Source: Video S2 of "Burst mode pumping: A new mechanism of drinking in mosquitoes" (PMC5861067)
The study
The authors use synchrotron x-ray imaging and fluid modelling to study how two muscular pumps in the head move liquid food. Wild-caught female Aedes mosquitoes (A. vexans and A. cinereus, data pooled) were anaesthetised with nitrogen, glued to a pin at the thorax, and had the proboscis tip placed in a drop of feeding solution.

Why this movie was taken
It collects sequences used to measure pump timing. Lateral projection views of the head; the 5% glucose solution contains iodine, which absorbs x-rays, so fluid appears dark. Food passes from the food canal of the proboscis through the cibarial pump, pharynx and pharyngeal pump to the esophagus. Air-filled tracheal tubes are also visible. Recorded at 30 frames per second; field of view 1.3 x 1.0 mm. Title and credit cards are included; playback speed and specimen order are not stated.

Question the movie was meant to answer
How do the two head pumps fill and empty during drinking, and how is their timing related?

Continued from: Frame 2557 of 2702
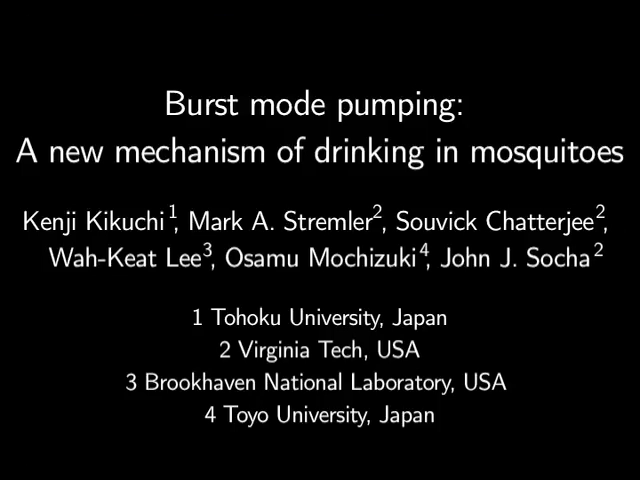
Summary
A mosquito drinks with two muscular pumps in series. In mosquitoes generally, dilator muscles enlarge each chamber, drawing liquid up the narrow food canal; elastic walls then recoil and push it toward the esophagus. Six *Aedes* females appear, separated by cuts.

The first (frames 106-206) pumps about four times a second, iodine solution darkening her clypeus and then the space beneath a trachea near the neck. The second (frames 211-991, two recordings) repeatedly fills and empties her cibarial pump, and in the later part of the footage the trachea over her pharyngeal pump tends to rise as it empties. The third (frames 997-1393) also works her cibarial pump, with neck tissue changing in step.

The fourth to sixth are seen dorsoventrally. The fourth moves a leg and shows no readable stroke (frames 1399-1501). The fifth pumps two to three times a second from frame 1506, stops at about frame 2186, and then moves antennae, head and leg. The sixth pumps with a two-second pause (frames 2263-2551). No chamber accumulates iodine solution.

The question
The movie shows both pumps filling and emptying, most clearly in the first and fifth females. The companion Video S1 replays parts of these two recordings slowly enough to time them. The cibarial pump fills gradually, then clears as the pharyngeal pump fills briefly. Peak pharyngeal filling follows peak cibarial filling by about 0.07 s in a 0.25 s cycle (first female, eleven strokes) and 0.06 s in a 0.38 s cycle (fifth, eight strokes). The pumps therefore alternate, with the cibarial pump leading. *Aedes togoi* behaves similarly (PMC4738329). The second female agrees moderately. The third and sixth show pumping but not a clear order, and the fourth shows none that can be read. Absorption in a projection gives the timing of filling, not volume.

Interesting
1. Tracheae move with the pharyngeal pump. The second female's arch rises as her cibarial pump clears (frames 511-986), and the sixth female's lateral lines spread when her pharyngeal band darkens (frames 2266-2546). Drinking might therefore squeeze or stretch the head's air supply. I am fairly sure of the displacement, unsure that it changes air flow. Measuring tracheal diameter during drinking and rest would test this.

2. Neck tissue darkens as the cibarial pump clears in the third female (frames 1001-1391), and possibly in sequence along the second female's neck (frames 817-991). It could be food boluses entering the esophagus. Confidence is moderate to low. Stronger iodine contrast at full frame rate could follow single boluses.

3. The fifth female's pumps stop before she moves (about frame 2186). The order is clear; its cause is not. She may have ended the meal, or lost the drop and drawn in air. Imaging the proboscis tip together with the pumps would separate these.

